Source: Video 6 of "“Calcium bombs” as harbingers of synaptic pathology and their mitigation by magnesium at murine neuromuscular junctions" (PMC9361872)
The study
The authors use omethoate, an organophosphorus inhibitor of acetylcholinesterase, as a model of excitotoxicity in isolated mouse nerve-muscle preparations, and examine contraction, calcium and the state of the neuromuscular junctions.

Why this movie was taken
It is the middle one of three recordings described as the same flexor digitorum brevis fiber, in 1 mM Mg2+, then about 30 min after raising bath Mg2+ to 5 mM (this movie), then back in 1 mM. The muscle was loaded with the calcium indicator Fluo-4 (brighter when calcium rises) and incubated for 1 h in 150 µM omethoate and 0.5 µM µ-conotoxin GIIIB, which blocks muscle action potentials. The nerve is stimulated during the recording (20 Hz, 2 s in the matching figure). Single widefield panel in false colour, apparently black/blue for low and green/yellow for higher signal. No clock, stimulus mark, scale bar or endplate label is visible in the two frames seen; this movie's frame rate is not stated (the study used up to 100 per second).

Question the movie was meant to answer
With Mg2+ at 5 mM, does the fiber's calcium signal change around nerve stimulation, and if so where, how strongly and for how long?

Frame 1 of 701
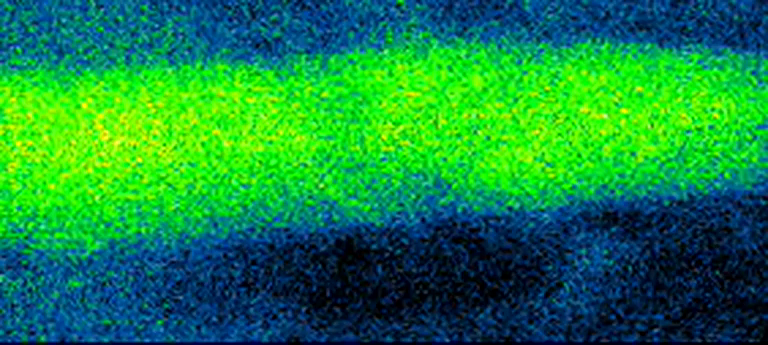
The system is a single flexor digitorum brevis fiber, a muscle cell that normally receives motor nerve input at one small endplate. Nerve impulses open presynaptic calcium channels, the terminal releases acetylcholine, and the receptors depolarize the endplate. Usually this triggers an action potential that releases calcium from the sarcoplasmic reticulum along the whole fiber. Here µ-conotoxin should block the muscle sodium channels, so a nerve-evoked calcium rise ought to be strongest and longest at the endplate. These fibers are nearly isopotential, however (PMC9826304), so endplate depolarization alone could reach the whole cell. Omethoate stops acetylcholinesterase from clearing transmitter, so each release should act longer and summate during a train. Raised Mg2+ is known to reduce release, so this recording probes how much of the response depends on transmitter output.

The fiber is probably at rest, although no stimulus mark confirms it. Fluo-4 signal fills the cell diffusely, with no sharply bounded hot spot. In the 1 mM Mg2+ recording described as the same fiber, the small bulge on its margin stays intensely bright for about a second after the train, so that bulge is probably the endplate. The modestly brighter stretch toward one end could reflect thickness, focus or dye loading as easily as higher calcium, since Fluo-4 is not ratiometric. Only change over time will report calcium.

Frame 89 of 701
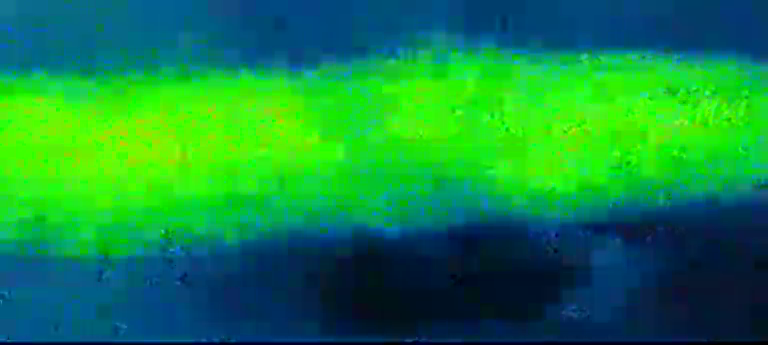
The fiber holds a steady resting calcium level through this interval. Fluo-4 brightness changes by only about 1% in any stretch, and no local rise appears or spreads. The slightly dimmer stretch between two brighter regions persists throughout, which fits fixed differences in thickness, focus or dye loading better than a calcium signal that rises and decays.

The cell slides slowly along its axis, away from its brighter end, by 2 to 3% of the visible length. The dark and pale areas of the flanking tissue move with it, so this is drift of the preparation, not contraction.

The nerve has probably not yet been stimulated. In the same fiber's 1 mM recording a rapid, regular ripple rides on Fluo-4 while the nerve is driven, and nothing like it appears here, although very weak release in 5 mM Mg2+ could also leave no trace. The steady signal does show that omethoate, with acetylcholine leaking spontaneously from the terminal, is not driving a visible calcium climb on this short timescale.

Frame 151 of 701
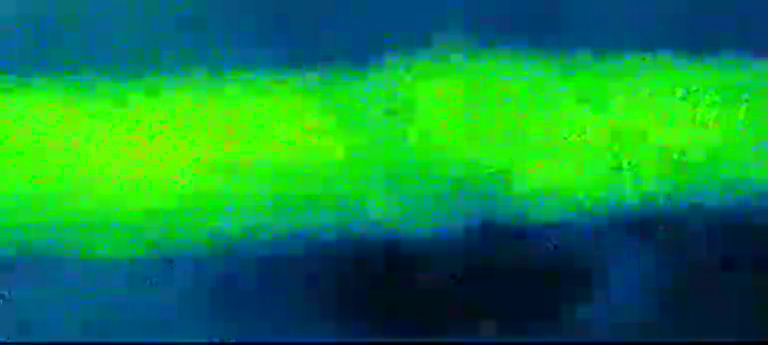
The fiber still shows no calcium transient. Fluo-4 stays near its earlier level along the whole visible length, and no local spot brightens and decays as a nerve-evoked endplate response should. The stretch just beyond the dimmer gap looks slightly brighter and sharper-edged by the end, but compression blocks update there, so this is not convincing evidence of rising calcium.

The fiber does slide slightly along its own axis. Its dim gap and the small bulge on its margin move the same way as the dark and pale areas of the neighbouring tissue. Such gradual, shared movement without a calcium rise fits passive drift of the muscle, or a pull from fibers out of view, better than contraction of this fiber. Because the dim gap travels with the fiber, it probably reflects the cell's thickness or dye content rather than uneven illumination.

Whether the nerve has fired yet remains unknown, so this does not yet show that 5 mM Mg2+ suppresses the response.

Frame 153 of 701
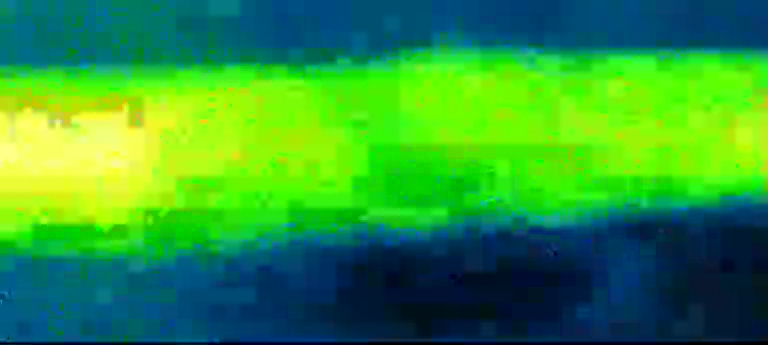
The fiber now shows its first clear calcium rise. Fluo-4 brightens within two frames, roughly 20 ms at the study's top frame rate, along the whole visible length, most at the end that was already modestly brighter and less toward the bulge and the opposite end. The dark tissue beside the fiber barely changes, so movement or a video refresh is an unlikely explanation for most of it; patchy refresh does make the response around the dim gap hard to grade.

Calcium diffusing from one endplate could hardly fill the fiber this fast. Depolarization probably spread along the membrane and released calcium from the sarcoplasmic reticulum, either passively, which is plausible because these fibers are nearly isopotential (PMC9826304), or through an action potential that escaped µ-conotoxin. The bright end is not where the endplate probably lies: in the 1 mM recordings of this fiber the hot spot forms at the bulge. Its larger rise more likely reflects thickness, dye or focus.

The abrupt onset fits the first pulse of nerve stimulation, although no mark confirms it. If so, 5 mM Mg2+ leaves enough acetylcholine release to raise calcium. No clear shortening accompanies it.

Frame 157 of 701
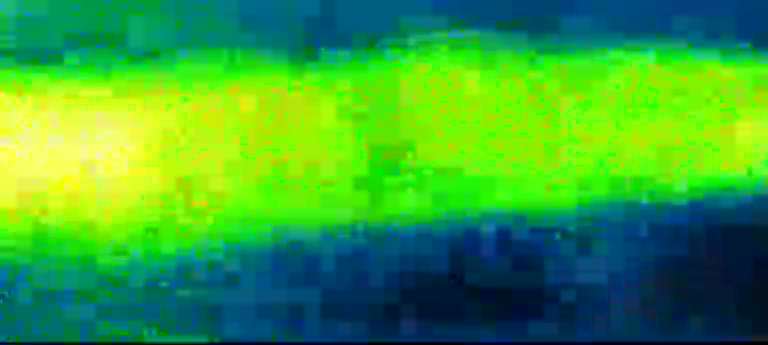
The fiber's calcium is still rising, after a brief pause at frame 155. A second, smaller step arrives at frame 157, about five frames after the first, which is the spacing expected of 20 Hz nerve pulses at close to 100 frames per second. The two steps therefore probably report two impulses, the second adding to calcium that has not yet cleared.

Fluo-4 brightens further in the stretch beyond the dim gap and slightly at the brightest end, with no front travelling between them. The lower part of the gap fills in patchily, which is probably video refresh rather than slow spread. The summation fits release from the sarcoplasmic reticulum outpacing reuptake, perhaps helped by acetylcholine that omethoate protects from breakdown.

The tissue flanking the bright end now brightens too, from this fiber's out-of-focus light or from neighbouring fibers responding. The fiber's margin and bulge move slightly outward on one side and the opposite margin shifts the same way farther along, suggesting sideways displacement. Weak contraction here or in other fibers could cause that, but shortening of this fiber is not shown.

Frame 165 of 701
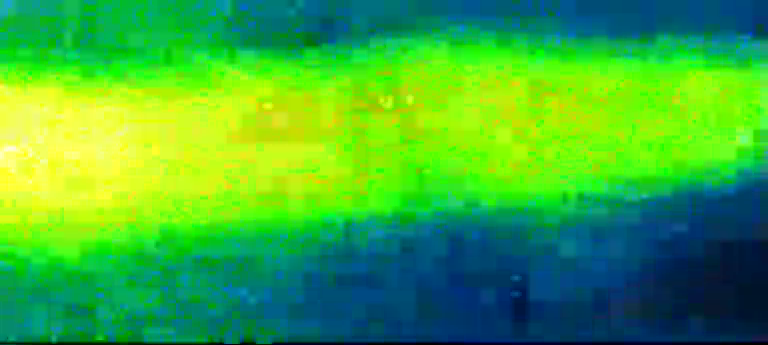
The fiber's calcium steps up once more by frame 159 and then holds or eases slightly to frame 165. Fluo-4 at the brightest end and near the far end falls back a little after that step, while the stretch around the bulge and former dim gap keeps gaining. Such a brief easing is what a fiber would do between summating nerve pulses, as reuptake into the sarcoplasmic reticulum trims each release, so it need not mean that release and reuptake have come into balance. Delayed video refresh could hide another pulse within it.

The bulge, the probable endplate from the 1 mM recordings, does not stand out: its signal merges with the rest of the cell. The response so far is therefore fiber-wide rather than local.

The far end's lower margin now curves inward at the edge of view, so some dimming there may be the fiber tapering or shifting rather than calcium falling. Shortening could draw that end in, but the bulge and gap barely move along the axis, so contraction remains unproven. Tissue beside the bright end keeps brightening, through scattered light or responding neighbours.

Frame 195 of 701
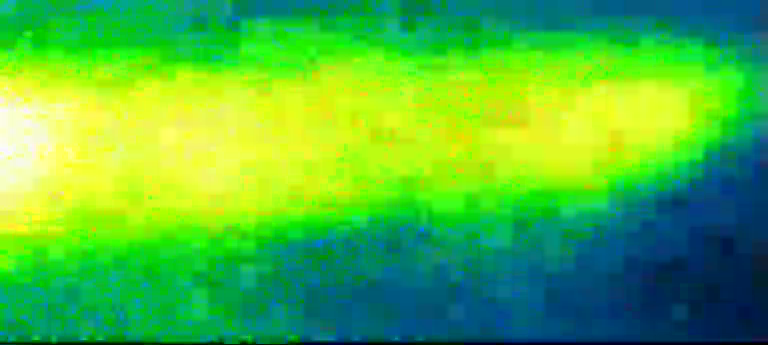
The fiber's calcium keeps climbing, now with a regular ripple riding on the rise. Fluo-4 ends brighter along most of the fiber, including the former dim gap and the far end. The ripple repeats about every 4.7 frames, the same period as in the 1 mM recordings, and a 20 Hz train would give it at about 94 frames per second. The nerve is therefore very probably being driven throughout, with each pulse adding calcium before the last has cleared, as expected when sarcoplasmic reticulum release exceeds reuptake.

The fiber now moves clearly along its axis toward the bright end. Its far end draws gradually into view as a rounded tip, and the bulge on its margin shifts the same way by about a tenth of the visible length. Arriving after the calcium rise, this fits calcium-activated crossbridges pulling the fiber, so contraction is now more likely. Because bulge and tip travel together, however, the shortening may lie beyond the bright end, or neighbouring fibers could be dragging this one. Movement also complicates brightness: a thickening or refocusing tip would put more dye in view, so its late brightening is not proof of a second calcium source there.

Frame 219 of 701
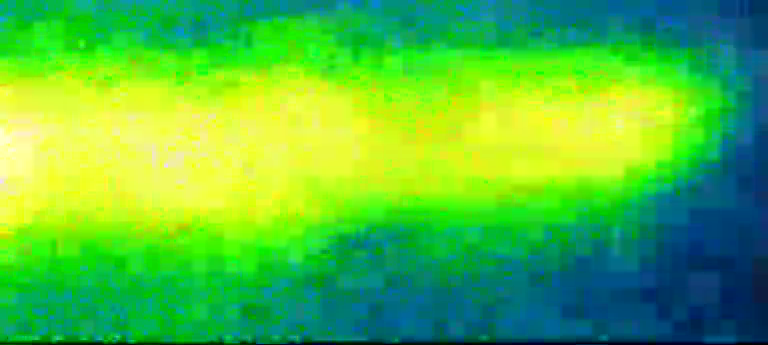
The fiber keeps its calcium high, and the rise is slower and more even along its length. Fluo-4 climbs a little further through the middle, while the core at the brightest end fades. The pulse-by-pulse ripple continues, so stimulated release probably still matches or slightly exceeds reuptake. The fading core is at least partly the hottest stretch sliding out of view, because it retreats in the same direction as the fiber moves.

The tip draws slowly farther in, by about 5% of the visible length, and the blurred bulge seems to shift the same way. Their separation does not shrink measurably, so the movement gives no sign that the far part itself is shortening; a pull from the bright-end side, by this fiber or its neighbours, is more likely. A dim band now lies between the bulge and the tip. It is not the resting gap, which lay on the other side of the bulge, and it could be a stretch with less calcium or one tilted out of focus.

The tissue beneath the far part brightens modestly, through scattered light, displaced tissue or responding neighbours. The sustained, pulse-locked signal indicates that 5 mM Mg2+ has not abolished transmission. In 1 mM Mg2+ a hot spot was building at the bulge by this stage; here none stands out.

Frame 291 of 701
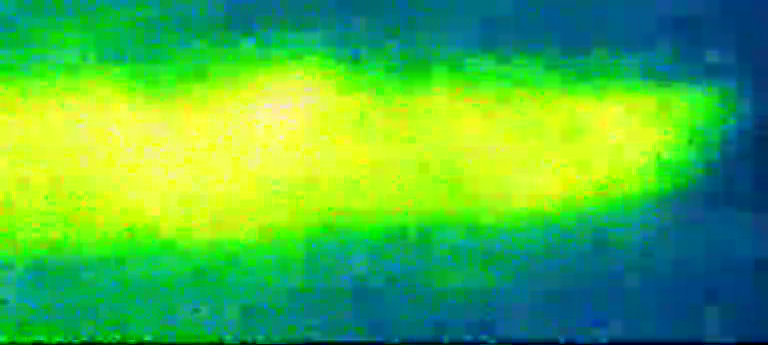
The fiber stays strongly calcium-loaded, but its climb has paused. Fluo-4 loses its brightest core at the originally brightest end and eases modestly along the fiber to about frame 267, then partly recovers, mainly near the bulge. The stimulus-paced ripple runs through the whole interval, so the nerve is still being driven, and release and reuptake into the sarcoplasmic reticulum are probably near balance.

The bulge is only now becoming a distinct bright patch, well over a second after onset. In 1 mM Mg2+ the same place was already an intense hot spot, and the rest of the fiber had dimmed around it. Here the order is reversed, with high calcium across the fiber and little local excess, as expected if less acetylcholine is released per pulse.

The tip draws in a little further until about frames 255 to 267, then extends back out while the whole fiber slides sideways. The bulge holds its place along the axis. However, the margins sharpen and the haze above the bulge clears, so the fiber is also changing focus or tilt, perhaps pulled by neighbours. The late brightening near the bulge therefore need not be renewed calcium release.

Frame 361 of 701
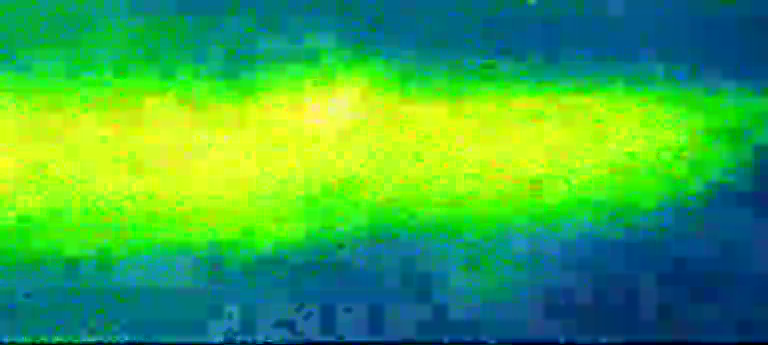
The fiber's calcium rises once more and then begins to fall as the nerve train ends. Fluo-4 strengthens to about frames 314 to 338, most at the bulge and just behind the tip. The stimulus-paced ripple fades out at about frame 345, roughly 40 cycles and 2 s after onset, which matches a 2 s, 20 Hz train, and the signal starts falling within a few frames of that. Calcium here therefore needs continued nerve impulses, and reuptake into the sarcoplasmic reticulum wins once they stop. The tissue beneath dims too, and blurring margins could account for some of the dimming.

The bulge keeps its bright spot as it moves, so the signal there belongs to the fiber. It is probably the endplate, since the hot spot in 1 mM Mg2+ forms at the same bulge, although it grew here as the margins came into sharper focus. Unlike in 1 mM, it fades along with the rest of the cell.

After frame 349, tip and bulge slide back together away from the originally brightest end, reversing the earlier pull. This fits relaxation as calcium falls, in this fiber or in neighbours dragging it.

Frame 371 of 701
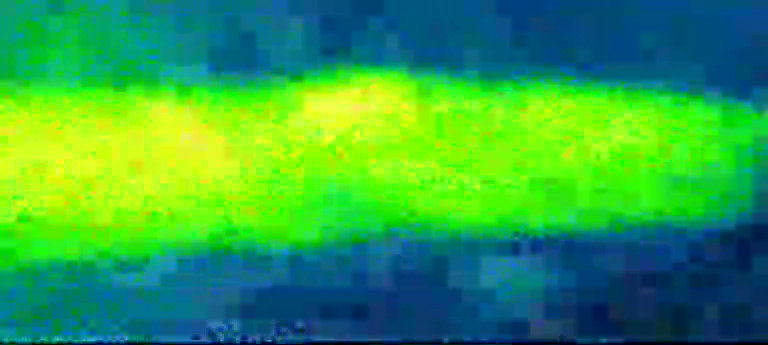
The fiber's calcium is now falling quickly but unevenly. Within ten frames, Fluo-4 dims most between the bulge and the tip and beneath the bulge, where the dim gap reopens, while the bulge and the originally brightest end stay higher. With nerve impulses over, the sarcoplasmic reticulum is likely pumping calcium back along most of the fiber. The margins sharpen as the signal drops, so blur is a poor explanation.

The bulge did not stand out as a hot spot at rest, so its slower fall is what an endplate would show, where omethoate-protected acetylcholine keeps receptors open for longer. The same place holds the lasting hot spot in 1 mM Mg2+, which supports that identity, but the excess here is far smaller. Thicker, dye-rich cytoplasm coming into focus could add to it.

Tip and bulge slide farther from the bright end, consistent with relaxation here or in neighbours.

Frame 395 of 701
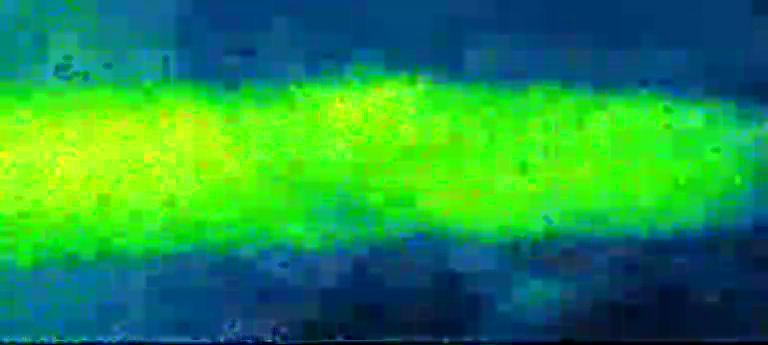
The fiber keeps clearing calcium, but more gradually than in the preceding ten frames. Fluo-4 now fades at the bulge, whose bright core shrinks and breaks up, and it also falls toward the tip and somewhat less at the originally brightest end, which remains the strongest. Sarcoplasmic reticulum pumps are probably outpacing what release remains. Lingering acetylcholine under omethoate could keep some depolarization going, though slow buffering or Fluo-4's high affinity could also leave this tail.

The bulge's excess has largely gone about half a second after the train. In 1 mM Mg2+ the same spot stayed intensely bright at this delay and for over half a second more, after the rest of the fiber had fallen. The prolonged endplate calcium is therefore what is missing here, as expected if Mg2+ has cut the acetylcholine that accumulates behind blocked acetylcholinesterase. Tissue beside the bright end dims along with the fiber, as expected for scattered light or recovering neighbours.

The lower flank beyond the gap holds its signal while the bulge opposite fades, perhaps because the fiber is rolling or refocusing. The bulge creeps a little farther from the bright end, consistent with slow relaxation.

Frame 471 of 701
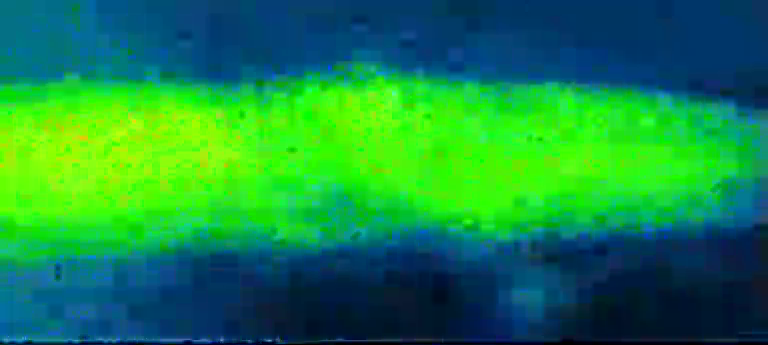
The fiber is now in a slow tail of calcium clearance, with most of the rise already gone. Fluo-4 eases further at the originally brightest end and at the bulge until about frames 433 to 446, then declines very slowly. By the end of the interval the far part is almost back to its level before onset, while the bright end and bulge keep only about a tenth of their rise. The decay therefore has two phases, a quick drop that followed the train and this much slower one. In skeletal muscle generally, pumps and parvalbumin first remove calcium quickly, then the slower tail follows as the buffers fill and give calcium back. Here, residual acetylcholine protected by omethoate might also keep some release going, and Fluo-4's high affinity would exaggerate the tail; the frames cannot separate these.

The bulge and the bright end fade together, so no prolonged endplate signal remains. Bulge and tip stay nearly in place along the axis, so most of the relaxation movement seems over, with calcium probably too low to sustain much crossbridge force.

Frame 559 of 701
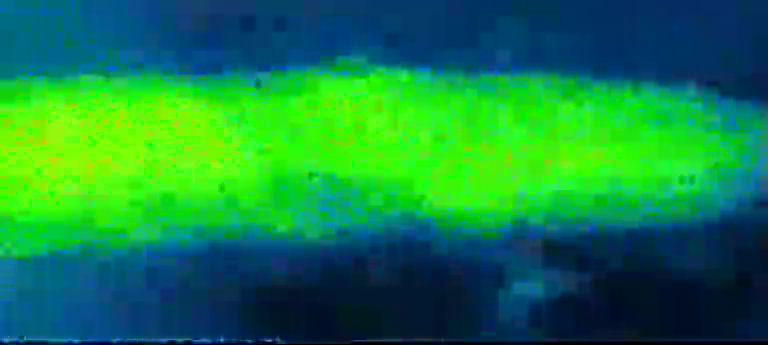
The fiber is close to its resting calcium and still settles very slowly. Fluo-4 falls by only a few percent of its peak rise along most of the length, leaving the far part at about its level before onset and the bright end and bulge slightly above theirs. The bulge's remaining bright patch fades into its surroundings and the outer rim near the tip dims slightly, while the originally brightest end stays strongest, as it was at rest.

Pumping into the sarcoplasmic reticulum is probably now almost balanced by calcium coming off buffers, as expected near the end of recovery. Weak release or entry from acetylcholine spared by omethoate remains possible, but a residue this small and still shrinking does not require it. It is not concentrated at the bulge, so it gives no sign of prolonged endplate activity.

The fiber shifts slightly sideways with little movement along its axis, which fits drift or a small focus change better than contraction. The dimmer rim near the tip may share that cause.

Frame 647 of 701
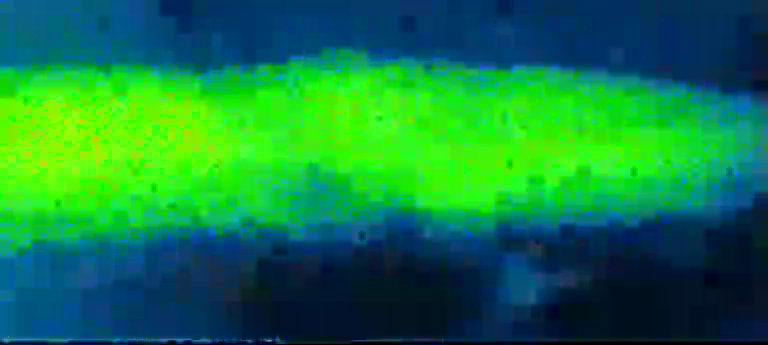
The fiber completes its calcium recovery extremely slowly. Fluo-4 declines slightly along its length: the strongest core at the originally brightest end shrinks and pales, and the bulge and the outer rim near the tip fade a little. The loss is only just beyond the flicker between frames, yet it runs the same way throughout. The signal is now within about 5% of its level before onset everywhere, and at or slightly below it toward the tip. Buffers giving the last calcium back to the sarcoplasmic reticulum pumps could explain this tail, although weak receptor activation by acetylcholine spared by omethoate remains possible. The flanking tissue also falls below its starting brightness, so bleaching or focus probably adds to the decline.

The fiber drifts sideways, and its bulge and gap edge slightly back toward the bright end. With calcium falling rather than rising, this fits passive movement of the preparation better than renewed contraction, and it may account for some of the dimming.

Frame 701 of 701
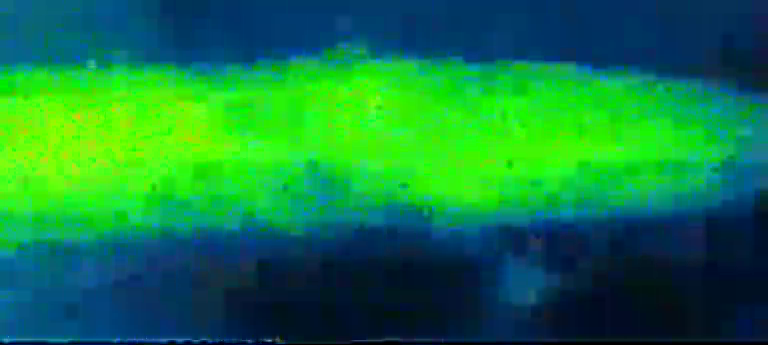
The fiber ends the recording at close to its resting calcium. Fluo-4 keeps the same distribution, strongest at the originally brightest end as it was at rest, and any further fading is no larger than the flicker between frames. A slight excess may remain at the bright end and bulge, but bleaching, focus and position shifts are of the same size. Reuptake and the return of calcium from buffers are probably in balance. No second transient appears, and the slight sideways shift of the margins looks like drift rather than contraction.

Overall, in 5 mM Mg2+ the fiber showed one abrupt, fiber-wide rise, a high phase that rippled with the stimulus for about 2 s, a quick fall when the ripple stopped, and a slow return to near baseline. The nerve train therefore very probably drove it, and transmission survived the raised Mg2+. The bulge brightened only late and lost its excess about half a second after the train, whereas in the 1 mM recordings of this fiber it stayed intensely bright for a second or more. Raised Mg2+ thus goes with loss of the prolonged endplate calcium, not of the fiber's response.

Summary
Motor nerve terminals release acetylcholine at the endplate, whose receptors depolarize the fiber and can trigger calcium release from its sarcoplasmic reticulum. Omethoate prolongs transmitter action, raised Mg2+ reduces release, and µ-conotoxin should block the spreading action potential.

The fiber stayed at rest through frame 151, drifting slowly with its surroundings. By frame 153, Fluo-4 rose abruptly along the whole visible length, most at the already brighter end. Calcium climbed in steps and stayed high, carrying a ripple about every 4.7 frames that lasted from onset to about frame 345. That is some 40 cycles, matching a 2 s, 20 Hz train at about 94 frames per second. From about frame 165 the bulge and rounded tip moved toward the bright end, probably through contraction of this fiber beyond the bright end or of neighbours. The bulge, which is the probable endplate because the 1 mM hot spot forms there, brightened only from about frame 283. Once the ripple stopped, the signal fell quickly and the fiber slid back. From about frame 395 the signal declined slowly, ending at frame 701 within about 5% of its level before onset.

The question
The movie answers it. The fiber's calcium changes in step with stimulation: the rise begins at frame 153, covers the visible length, is maintained for about 2 s, and starts to fall within a few frames of the last ripple. Transmission therefore survives 5 mM Mg2+. What is missing is persistence at the endplate. In 1 mM Mg2+, before and after, the same bulge becomes an intense hot spot while the rest of the fiber dims during the train, and it stays bright for a second or more afterwards. Here its excess is modest, late and largely gone by frame 395, about half a second after the train. In the last recording the effect returns, with a second hot spot nearer the tip. This fits less acetylcholine accumulating per train, although release itself was not measured. Amplitudes cannot be compared between recordings, because resting brightness and display scale differ and the fiber moves.

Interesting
The rise spans the fiber within two frames despite µ-conotoxin. These fibers are nearly isopotential (PMC9826304), so endplate depolarization may spread passively, or sodium-channel block may be incomplete at 0.5 µM, since 1 to 2 µM was used to block action potentials in that study. The spread is fairly certain, its cause is not. Record membrane potential during the train, adding more toxin or a receptor blocker.

In 5 mM Mg2+ the fiber-wide signal is sustained through the train, whereas in 1 mM it decays within the first 1.3 s while the endplate stays high. One guess is that heavier endplate depolarization in 1 mM inactivates release elsewhere. The difference is clear in these recordings, its cause is not. Vary Mg2+ or stimulus rate while recording voltage and calcium together at and away from a labelled endplate.

At frame 701 the tip remains partly in view and the bulge rests nearer the bright end than in frame 1, although calcium has largely recovered. The fiber may keep residual shortening, or the preparation may have shifted; it had drifted by some 4% of the visible length before stimulation. The displacement is moderately certain, its cause is not. Track sarcomere length, with and without a myosin inhibitor.

